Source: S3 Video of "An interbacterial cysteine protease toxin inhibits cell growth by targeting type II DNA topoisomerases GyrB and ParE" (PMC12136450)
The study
The authors examine Cpe1, an Escherichia coli effector associated with the type VI secretion system and predicted to be a papain-like cysteine protease, and its partner immunity protein Cpi1. They ask how the toxin acts on bacterial cells and how producers are protected.

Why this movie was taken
It belongs to a set of four time-lapses of E. coli carrying an empty vector, expressing the Cpe1 toxin domain, expressing a mutant toxin domain, or co-expressing toxin domain and Cpi1. This one shows the mutant, Cpe1tox C362A, in which the cysteine of the predicted catalytic triad is replaced by alanine. Live cells lie on a 1.5% agarose pad containing inducers (arabinose, IPTG) and antibiotics. The strain is probably BL21 (DE3), though this is not stated for the movie. Single panel, phase contrast, no fluorescent marker. One image every 10 min; the printed clock runs from 00:00:00 to 00:02:30, read as days:hours:minutes (2 h 30 min). Scale bar 2 µm.

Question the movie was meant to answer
How do cells expressing the C362A mutant behave over time in growth, division and shape?

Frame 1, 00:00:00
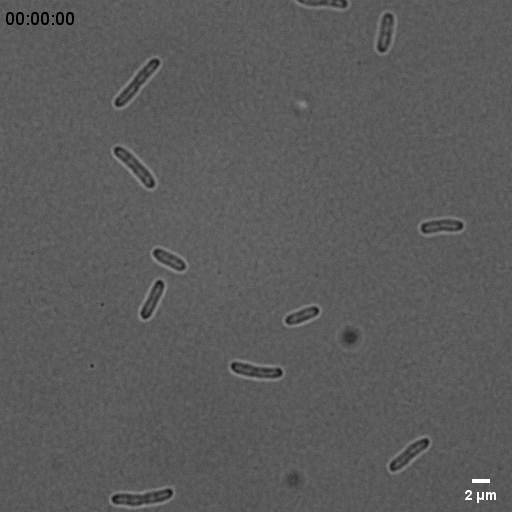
Each E. coli cell here is a rod whose peptidoglycan wall holds its shape against turgor. The cell lengthens by inserting new wall along its sides, replicates and segregates its chromosome, then builds an FtsZ ring at midcell that constricts to give two daughters. On an agarose pad with nutrients, repeated rounds normally turn each founder into a microcolony. The inducers should make these cells produce the Cpe1 toxin domain with its predicted catalytic cysteine changed to alanine. A papain-like protease uses that cysteine as the nucleophile that attacks the peptide bond, so C362A should still be made but be unable to cut its target. If cleavage causes the toxicity, these cells should grow and divide much as empty-vector cells do; if binding alone were harmful, growth or division should still falter. Phase contrast cannot confirm that the protein is present.

At the start, eleven cells, one cut off by the field edge, look intact: dense, smooth rods about 4 to 7 µm long, with no bulging, filaments or emptied ghosts. Most are well separated, but two short ones on the left lie less than 2 µm apart, so their descendants may soon share one cluster. The range of lengths fits an unsynchronised population, the shorter cells probably newer-born and the longer ones nearer division. A few show a faint midcell narrowing, possibly early constriction. Growth itself cannot be judged from one frame.

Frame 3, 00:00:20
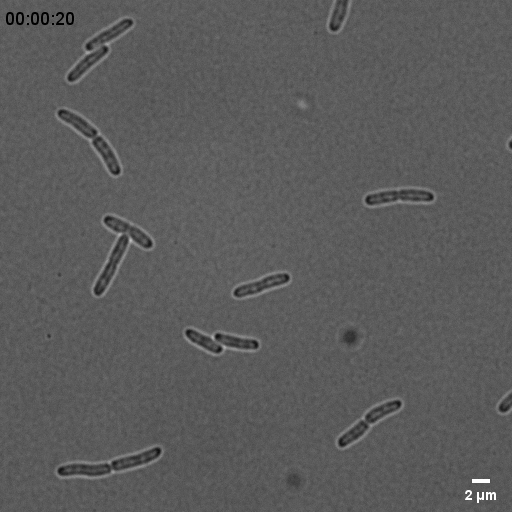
The cells are growing and completing division, so whatever C362A protein they contain has not blocked either process so far. Cells that stay in view lengthen about 1.5- to 1.7-fold in 20 min, implying a doubling time near 30 min, while their width hardly changes, as expected when new wall goes into the sides of the rod. Longer founders divide first: three are deeply pinched at midcell by 10 min. By 20 min two pairs of daughters have slipped past each other, probably because growth pushes their poles apart once the septum is split. Shorter founders lag, and several now show a midcell furrow, consistent with normal size-linked division timing and near-equal daughters.

Constriction implies that the FtsZ machinery works and probably that chromosomes are being segregated, though neither is labelled. The protein may still be accumulating, so a delayed effect remains possible. Cells entering the field edge come from field drift, not division.

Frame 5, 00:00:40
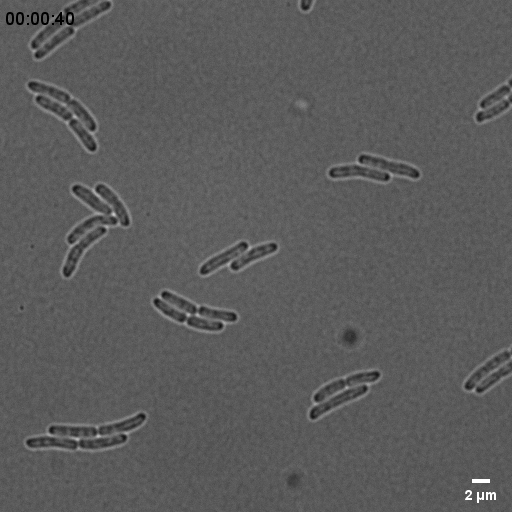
The C362A cells have entered a second round of division without slowing down, which weakens the idea of a delayed effect as the protein builds up. Total cell length in families that stay in view rises about 1.75- to 1.85-fold in 20 min, a doubling time of roughly 25 min, at least as fast as before. The longest founder's daughters have already split by 30 min, and two other families reach four cells by 40 min, each cell about 4 to 5 µm long. The founders that lagged have now finished their first division.

Septation stays near midcell, and width stays even. One sister of the lower-right pair has divided while the other has not, ordinary cell-to-cell variation in timing. After separation, daughters slide alongside each other into small parallel arrays, probably because elongation pushes their touching poles past one another while adhesion keeps them close; the slight bends probably have the same mechanical origin. No cell filaments, bulges or lyses.

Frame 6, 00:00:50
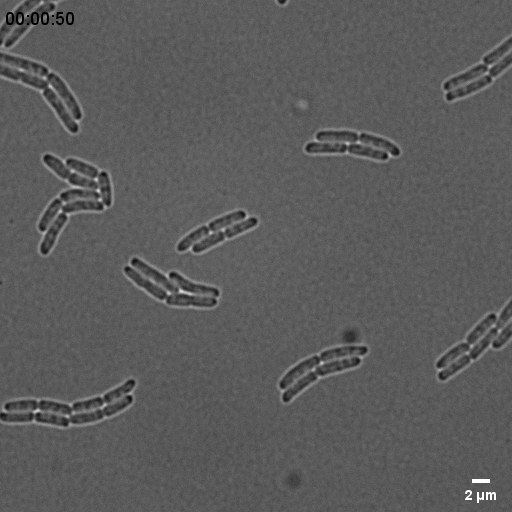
The C362A cells keep growing and dividing with no sign of growing toxicity. In families fully in view, total length rises about 1.3- to 1.4-fold in 10 min, a doubling time of roughly 20 to 25 min, at least as fast as earlier. The longest founder's family has gone from four cells to eight, its third division. A second group of eight has formed too, but it comes from two neighbouring founders whose families touch, so each is completing only its second division, as are two later families that have gone from two cells to four. The delayed sister in the lower-right family has now divided, so its lag was minor timing variation.

The central four-cell family has elongated without dividing; two of its cells now show midcell furrows, as expected between divisions. Newborns are mostly about 3.5 to 4.5 µm long, showing that division keeps pace with growth.

The two-founder group is folding, with sisters turned at sharp angles where they separated. E. coli on agarose grips the surface most strongly at its old poles, so sisters elongate toward each other and buckle at the junction between them (PMC5856753). That probably happens here, helped by the two families pressing on each other; the rods themselves remain intact.

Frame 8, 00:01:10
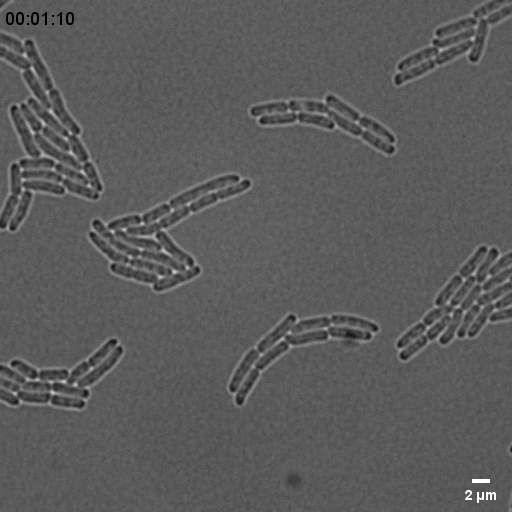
The C362A cells are still growing and dividing at full pace 70 min in. In the two isolated four-cell families, total cell length rises about 1.8- to 1.9-fold in 20 min, a doubling time of roughly 21 to 24 min. Both lengthen through 01:00, furrow at midcell, and reach eight cells by 01:10, with daughters mostly 4 to 5.5 µm long. The central family that lagged at 00:50 had eight cells by 01:00, confirming that its furrows were productive.

One neighbouring family has seven cells because one, about 8 µm long, has not split although its sister has. Its even width and intact outline suggest a late division rather than filamentation, though later frames must confirm this.

Growth is also bringing microcolonies together: elongating families have pushed their poles into neighbours, and chains are folding into single-layer patches. The resulting bends are probably mechanical, since the cells show no bulging or lysis. This increasingly argues that the predicted catalytic cysteine is needed for toxicity, provided the mutant protein is made.

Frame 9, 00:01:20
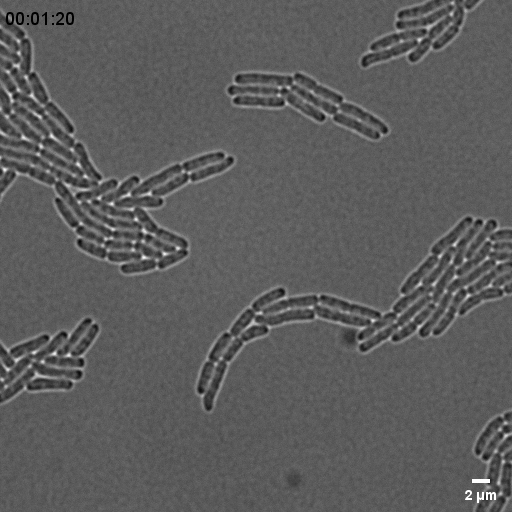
The C362A cells are still growing exponentially and starting another round of division, with no sign of a late toxic effect. In the isolated upper family, summed cell length rises about 1.35- to 1.4-fold in 10 min, a doubling time near 22 min; most of its cells have reached 5 to 6 µm and are still undivided or just furrowing. The isolated lower family has gone from eight cells to about eleven, with furrows in several others, and most of the central family has divided into cells about 3.5 to 4 µm long.

The 8 µm cell appears to have split into two cells of about 5 and 6 µm, supporting late division rather than filamentation.

Growth is now also rearranging the colonies. Daughters splay away from the curved lower chain, probably because separation releases stress at the bend. Families are meeting as they expand, yet cells stay intact, even in width and in a single layer.

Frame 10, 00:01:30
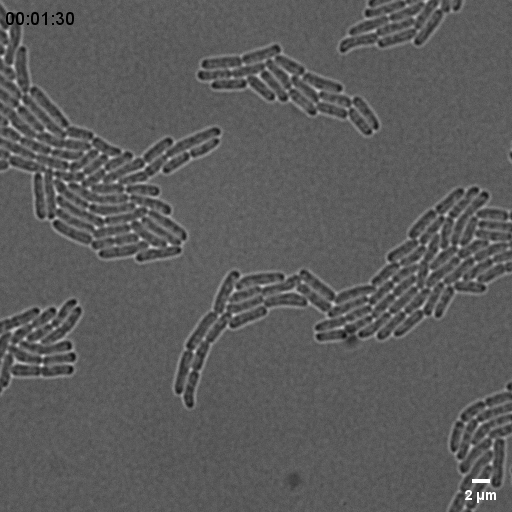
The C362A cells have completed another division round at an almost unchanged pace, so 90 min on inducers still brings no visible growth arrest. The isolated upper family goes from about nine cells to sixteen, its fourth round, with daughters mostly 3.5 to 4.5 µm long. Its summed cell length rises roughly 1.3-fold in 10 min, a doubling time near 25 min. The curved lower family reaches about sixteen, counting two daughters now packed against its neighbour.

The central family is in the opposite phase: its recent newborns have elongated, several to about 5 µm. Families are therefore simply out of step, each still alternating elongation with septation.

Newly separated sisters in the upper family meet at sharp angles, and two cells at the central patch's edge now lie crosswise, probably swung round by growth against crowded neighbours. Neighbouring colonies are merging, yet the layer stays single and no cell visibly bulges or lyses.

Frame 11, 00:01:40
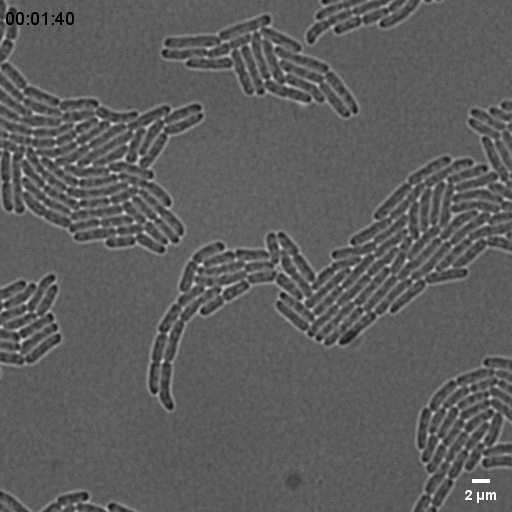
The C362A cells keep alternating elongation with septation, and 100 min on inducers still brings no slowing. The isolated upper family stays at sixteen cells but lengthens, from mostly 3.5 to 4.5 µm to about 5 to 6 µm, roughly 1.25- to 1.3-fold in 10 min, similar to the previous interval. The curved lower family is dividing, from about sixteen cells to the low twenties, its exact boundary now blurred by contact. At its tip, the longer of two neighbours has split while the shorter has only elongated, again suggesting size-linked timing.

Of the two crosswise cells, one has divided and the other has reached about 7 µm with even width; late division is likelier than filamentation, but needs confirming.

In the lower-left family, three parallel outer cells have swung together about the junctions with their inner neighbours. Compression along elongating files probably buckles them at these weak joints, rather than damaging the rods: no cell bulges or lyses.

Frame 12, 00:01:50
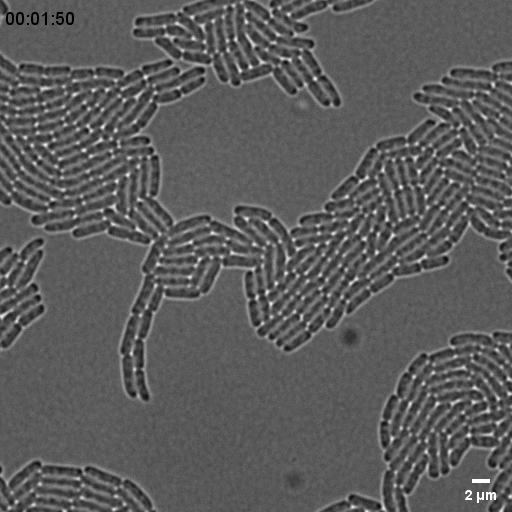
The C362A cells complete another division round at 110 min with no loss of pace, so the mutant protein, if made, still looks harmless. In the upper family, now partly cut by the field edge, most of the sixteen elongated cells have divided, giving roughly thirty, now mostly 3 to 4.5 µm long: its fifth round, about 20 min after the fourth. At the free tip of the curved lower family, the neighbour that had only elongated has now split, while the earlier newborns have lengthened to about 4.5 µm. The crosswise outer cells of the central patch can no longer be found, probably because drift carried them out of view, so whether the 7 µm one divided stays unknown.

Expansion has brought the large left colony into contact with the curved family. Around the junction, blocks of parallel cells have reoriented together, some now lying along the colony edge, probably because growth pressure rotates adhering sisters as units when the way ahead is blocked. Despite this crowding, the rods keep even width, and no cell visibly bulges, lyses or filaments.

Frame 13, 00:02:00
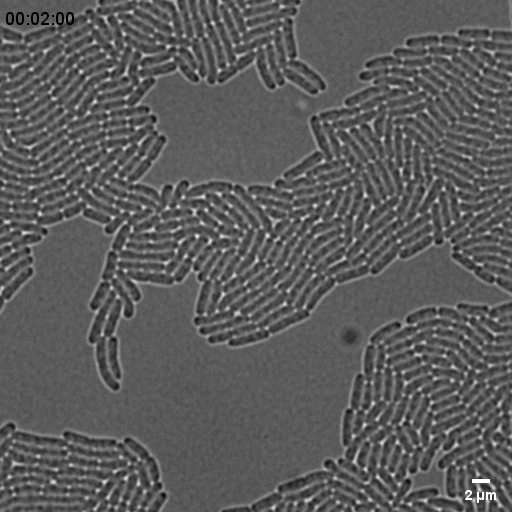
At 120 min the C362A cells are still growing at the earlier pace, and many of the last round's newborns are in the elongation half of their cycle. Upper-family cells that were about 3 to 4.5 µm long are now mostly around 4.5 to 6 µm. At the curved family's free tip, two cells lengthen about 1.3- to 1.4-fold without dividing, while one cell nearer the base has apparently split.

That chain has also buckled: cells near its base splay to both sides although open space lies around them. Lateral crowding therefore isn't required; side-by-side files pushing end to end against adhesion and drag probably suffice.

The upper family has now merged with the large left colony. At the left colony's junction with the curved family, two short cells point outward into open space, probably newborns squeezed aside, though tilting could shorten them. Elsewhere rods keep even width, without visible bulging, lysis or filamentation.

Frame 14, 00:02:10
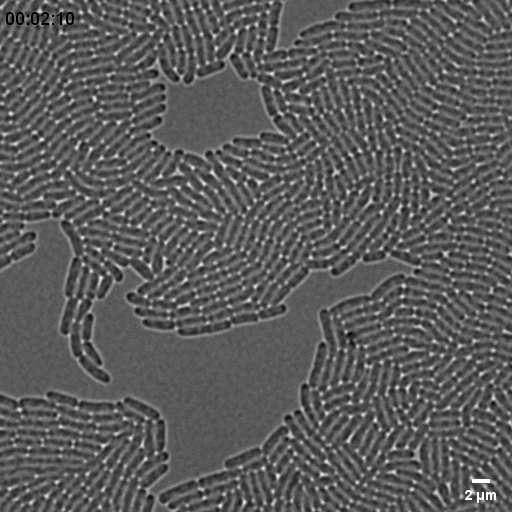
The C362A cells are dividing again at 130 min, at an undiminished pace. At the free tip of the curved chain, the long cell and its shorter neighbour have both split at midcell, leaving four daughters of about 3 to 4 µm. Their summed length rose roughly 1.3-fold in 10 min, matching earlier intervals. Short cells are now also common inside the large patches, consistent with many others having divided, though families there can no longer be traced.

Expansion has joined the upper and right colonies and the right and lower-right colonies, enclosing a cell-free space. A notch beside the curved chain has largely closed as its bordering blocks pushed together, probably because growth displaces whole groups of cells faster than they can rearrange. At the left colony's outer junction, the two short outward-pointing cells no longer stand out: many rods along that edge now point their poles into the enclosed space, probably because pressure from behind drives whole files outward. I see no clear bulging, lysis or filamentation, so crowding still reorients these cells without visibly harming them.

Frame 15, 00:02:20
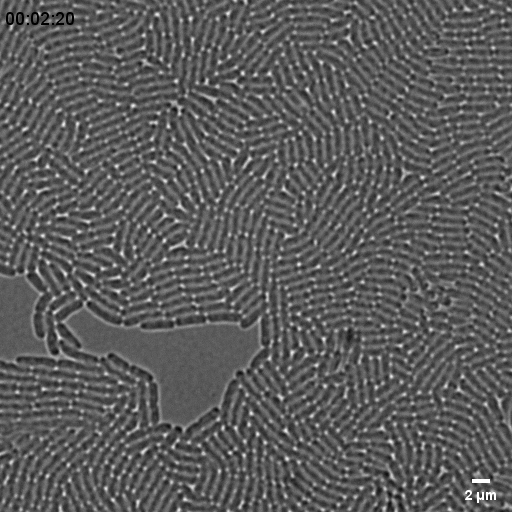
The C362A cells are still growing, and their expansion has now filled most of the open agarose at 140 min. The cell-free space of about 13 by 9 µm enclosed at 02:10 has closed completely, leaving a seam where poles meet from several directions. The inlet between the central and right colonies has also shut, and the right and lower-left colonies have met, enclosing the last large gap. Many cells advance together, so fronts probably move faster than any one rod lengthens.

The curved chain is now caught between the upper and lower-left colonies: its files fold into zigzags, and its tip rests against the lower family. Two tip cells, if followed correctly, lengthened about 1.2-fold without dividing, the elongation half of their cycle.

Irregular dark and bright spots have appeared deep in the right colony and, separately, in a patch of crowded cells at the lower field edge. Cells there may be tilting or starting a second layer under pressure; isolated damage cannot be excluded. Elsewhere the rods stay intact, without clear filamentation.

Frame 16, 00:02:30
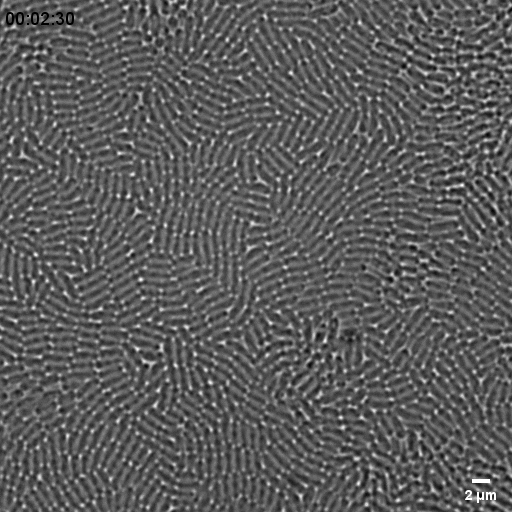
The C362A cells have filled the last open agarose, so the layer now covers the whole field at 150 min. Both gaps beside the curved chain have closed within 10 min, leaving only a tiny space between converging poles. The chain can no longer be told apart, and ordered files of ordinary-length rods now span its site. The gaps were about a twentieth of the field, whereas growth at the earlier pace would add roughly 30% in area, so the surplus cells probably leave the field, pack tighter or pile up.

Irregular dark and bright texture now fills a broad area at the upper right, where rows still lay regular at 02:20. It also marks the right and lower-right colonies, with smaller patches at the top left and lower left. Its rise at several separate crowded places favours tilting or second-layer formation over isolated damage; other E. coli colonies growing under agarose push cells into a second layer by mechanical force, often where colonies collide (PMC4208374). Local defocus or hidden lysis cannot be excluded.

Elsewhere rods keep even width without clear filamentation. Over the movie, continued growth and division support C362 being needed for toxicity, provided the mutant protein is made.

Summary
E. coli rods lengthen by adding side wall at nearly constant width, then septate near midcell. Here, cells meant to express Cpe1tox C362A kept repeating that cycle. Eleven intact founders at 00:00 lengthened with a doubling time near 30 min over the first 20 min, and longer founders divided first. By 00:50 the longest founder had given eight cells. From 00:20 to about 02:10, traceable families or cells kept doubling in roughly 20 to 25 min, with variation but no progressive slowing. The isolated upper family reached sixteen cells at 01:30 and about thirty at 01:50. The 8 µm cell that seemed late at 01:10 had split by 01:20; another long cell at 01:40 was lost from view before its fate was clear.

Growth also shaped the colonies: sisters slid side by side, chains folded at division sites, and blocks of aligned cells turned together. Colonies merged from about 01:10, and by 02:30 a nearly continuous layer covered the field. Irregular texture in crowded areas probably reflects tilting or a second layer.

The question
This movie clearly answers how these cells behave: they grow, divide near midcell and keep a regular rod shape, with no clear filamentation, bulging or lysis. Frames 00:00, 00:50, 01:30 and 01:50 show this best; 02:00 and 02:30 extend it to confluence, although individual cells cannot be followed and hidden damage cannot be excluded at the end.

The companion movies sharpen the meaning. Empty-vector founders lengthened about 1.6-fold in the first 20 min and 1.8-fold in the next 20, as C362A founders did, and also filled their field with short rods. Active-toxin cells lengthened just as fast at first but then often failed to divide, becoming filaments of 15 µm or more by 01:50 and still leaving much of the field open at 02:30. Sustained midcell division, more than early growth rate, is therefore what separates C362A from active toxin. This fits a need for C362, and so for protease activity, but still requires evidence that the mutant protein is made and stable. A small later growth cost is not excluded.

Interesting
1. Growth speeds up after the first 20 min, from about 29 to 24 min per doubling in the same families. Empty-vector cells do the same, so the mutant protein is not needed for it. Cells may be recovering from transfer to the pad. Confidence is moderate: few families, one movie each. Tracking single cells after different waiting times on the pad would test this.

2. Chains bend sharply at junctions between sisters, even beside open space (00:50, 02:00). E. coli adheres most strongly at old poles, so sisters elongate toward each other and buckle at the junction between them (PMC5856753). The folding is clear; this cause is probable here. Removing surface adhesins or changing agarose stiffness should alter fold angle and frequency if this is right.

3. Irregular texture appears in crowded regions at 02:20 and covers more of the field by 02:30. Growth pressure may tip rods and start a second layer, as in other E. coli colonies under agarose (PMC4208374). Similar texture appears in the crowded empty-vector and toxin-plus-Cpi1 movies, so it is not specific to C362A. Confidence is moderate, since defocus or local lysis could contribute. Confocal z-stacks with a membrane dye and propidium iodide would separate these.

